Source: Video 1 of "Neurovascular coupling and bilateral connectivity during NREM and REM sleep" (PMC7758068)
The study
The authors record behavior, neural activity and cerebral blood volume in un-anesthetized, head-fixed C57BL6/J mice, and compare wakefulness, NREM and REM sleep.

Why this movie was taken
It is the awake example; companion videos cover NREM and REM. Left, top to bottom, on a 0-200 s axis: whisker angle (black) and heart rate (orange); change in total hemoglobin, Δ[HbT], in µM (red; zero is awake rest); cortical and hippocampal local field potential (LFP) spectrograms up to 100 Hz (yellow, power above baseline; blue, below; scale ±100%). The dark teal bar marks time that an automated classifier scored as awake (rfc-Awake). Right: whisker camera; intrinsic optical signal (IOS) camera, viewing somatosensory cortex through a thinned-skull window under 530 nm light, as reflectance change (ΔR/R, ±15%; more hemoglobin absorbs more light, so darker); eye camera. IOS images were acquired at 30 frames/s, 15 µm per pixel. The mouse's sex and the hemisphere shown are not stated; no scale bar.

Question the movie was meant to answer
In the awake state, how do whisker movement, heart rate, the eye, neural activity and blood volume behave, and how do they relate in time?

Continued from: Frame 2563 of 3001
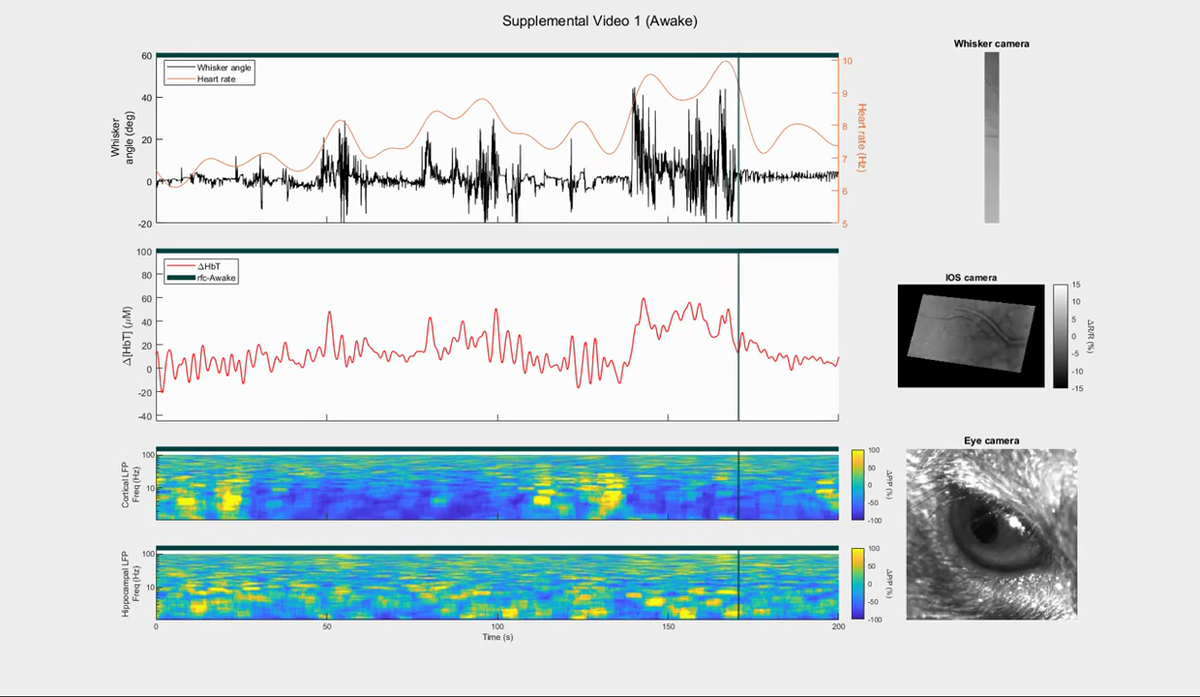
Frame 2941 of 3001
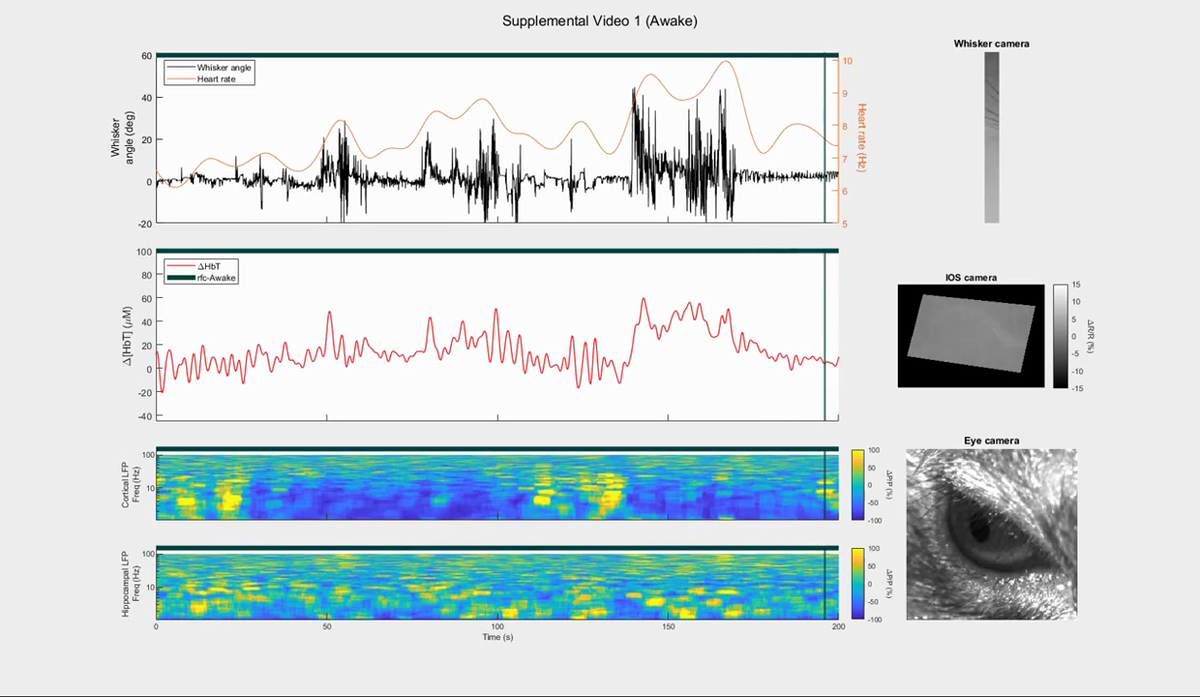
The mouse settles into sustained quiet wakefulness, and its cortex drains the remaining extra blood slowly. After a brief rebound in Δ[HbT] to the high 20s at 172 s and a smaller one at 174 s, with the probable arterioles partly dark again, volume falls to about 6 µM by 181-182 s. It then makes only small swings around this level while the window becomes nearly uniform. Returning arteriolar tone would explain this decline.

The broad probable vein stays darker than the tissue at 179-183 s after the arteriolar tree has faded, then loses contrast by 188 s. The brain is not visibly displaced now, so this favors slow venous drainage.

Heart rate falls from about 9 to just above 7 Hz by 177 s, then rises to about 8 Hz near 188 s without whisking or a blood surge, so autonomic drive can shift without matching cortical filling. The pupil becomes smaller. Low-frequency cortical power stays suppressed until about 193 s, then returns toward baseline, suggesting that weakening neuromodulatory drive lets synchrony return well after movement stops.

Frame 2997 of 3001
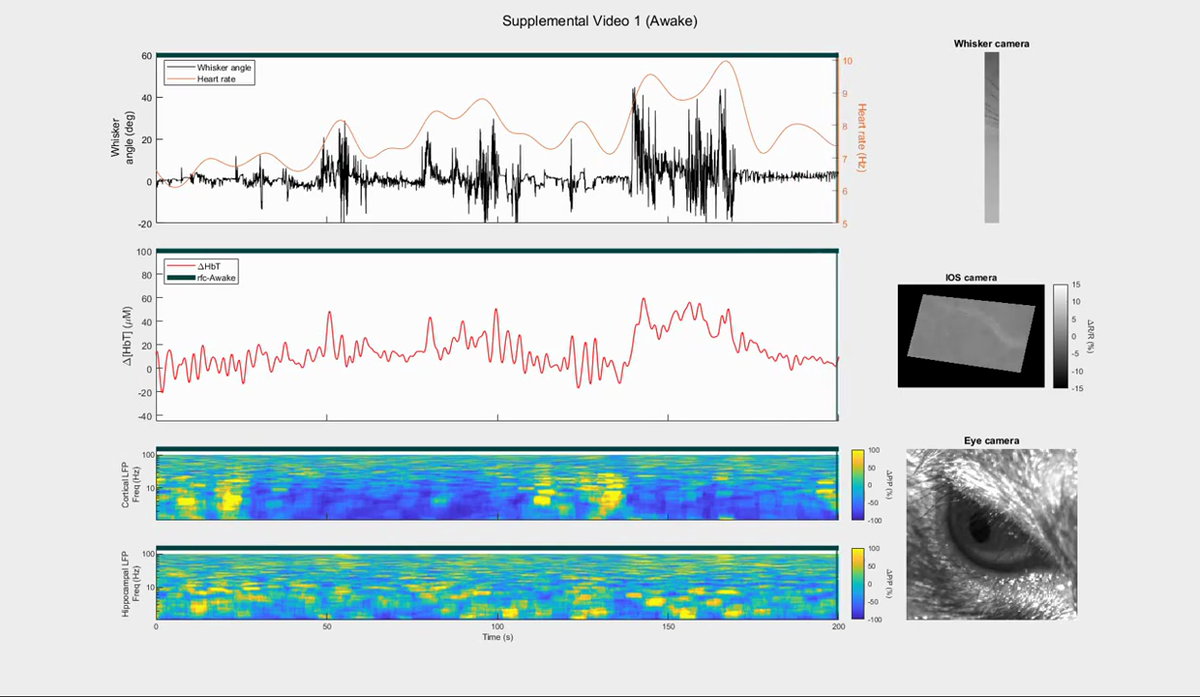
The mouse ends the record in quiet wakefulness, with its cortical blood supply close to its resting level. Over these last four seconds or so, Δ[HbT] makes only a small dip, from about 5 µM to near zero and partly back, and the probable arterioles barely stand out from the tissue. Small fluctuations in arteriolar tone could explain this. The broad probable vein stays slightly light and is a little clearer at the end, suggesting less hemoglobin than at baseline. This would fit continued venous drainage, although the contrast is weak.

The whiskers make only tiny movements, heart rate eases to about 7.5 Hz, and the pupil stays small in an open eye. Cortical power remains stronger at some lower frequencies, as in the quiet spells near 20, 112 and 133 s. Synchrony therefore reappears at low arousal without a blood surge, and the mouse is still scored awake.

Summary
In this awake mouse, arousal and movement reach cortical vessels through neurons, neuromodulators and probably arteriolar muscle. Quiet wakefulness came first: from 0 to 25 s, Δ[HbT] swung between about −20 and +16 µM with little whisking, while probable arterioles emptied and refilled. Cortical low-frequency power strengthened around 18-25 s, then fell below baseline around the time of a blink at 26 s. Whisking bouts near 50, 80-105 and 140-170 s brought faster heart rate and blood surges to about 48, 50 and 60 µM. The first surge peaked before the heaviest whisking, then collapsed to nearly 5 µM by 56 s while the mouse was still active. The strongest bout followed a quiet, synchronized spell at 128-136 s; arterioles and tissue filled together, the pupil widened and heart rate neared 10 Hz. After whisking stopped near 170 s, blood volume declined to about 6 µM by 182 s, the pupil shrank, and synchrony partly returned after about 193 s. The classifier scored wakefulness throughout.

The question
The movie answers this partly. Over tens of seconds, whisking, faster heart rate, a wider pupil, suppressed low-frequency cortical power and higher blood volume tend to go together (frames 764, 2136, 2493), and most ease in quiet (2941, 2997). Over seconds they separate. Blood volume oscillates without sustained whisking (386), falls during vigorous whisking (841, 2493) and can peak before heart rate (764). Cortical desynchronization outlasts movement by more than 20 s (2563, 2941). Hippocampal power shows no obvious link to behavior by eye. The Δ[HbT] trace follows one part of the window more closely than the rest, so it does not stand for the whole cortex in view. One mouse and a few bouts cannot establish typical lags or causes, and this movie alone cannot compare wakefulness with sleep.

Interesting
1. Arterioles and the tissue around them fill and empty together, but neighbouring parts of the window differ by up to about 1.5 s (98, 145, 162 and 170 s) and briefly move in opposite directions at 160-161.5 s. Separate vascular territories may receive different neural drive. I am fairly sure of the pattern, unsure of the cause. Mapping whisker and body areas, with neural calcium imaging alongside blood volume, would test it.

2. The trunk of the broad probable vein lightens for less than a second as movement begins (79, 139 s), then darkens with the tissue and drains late (179-183 s). In other mice, large draining veins lose hemoglobin early in locomotion (PMC11931294). My confidence is low to moderate, because vessel identity is inferred and brain displacement makes most of the vein's light and dark edges during movement. Venous diameter imaging with intracranial pressure and body-motion recording would test it.

3. Low-frequency power stays suppressed after whisking ends and the pupil narrows (171-193 s). Neuromodulatory drive may fade slowly, or different transmitters may control pupil and cortex. I am fairly sure of the delay, unsure of the mechanism. Noradrenaline and acetylcholine sensors, with locus coeruleus silencing, across many bouts would test it.

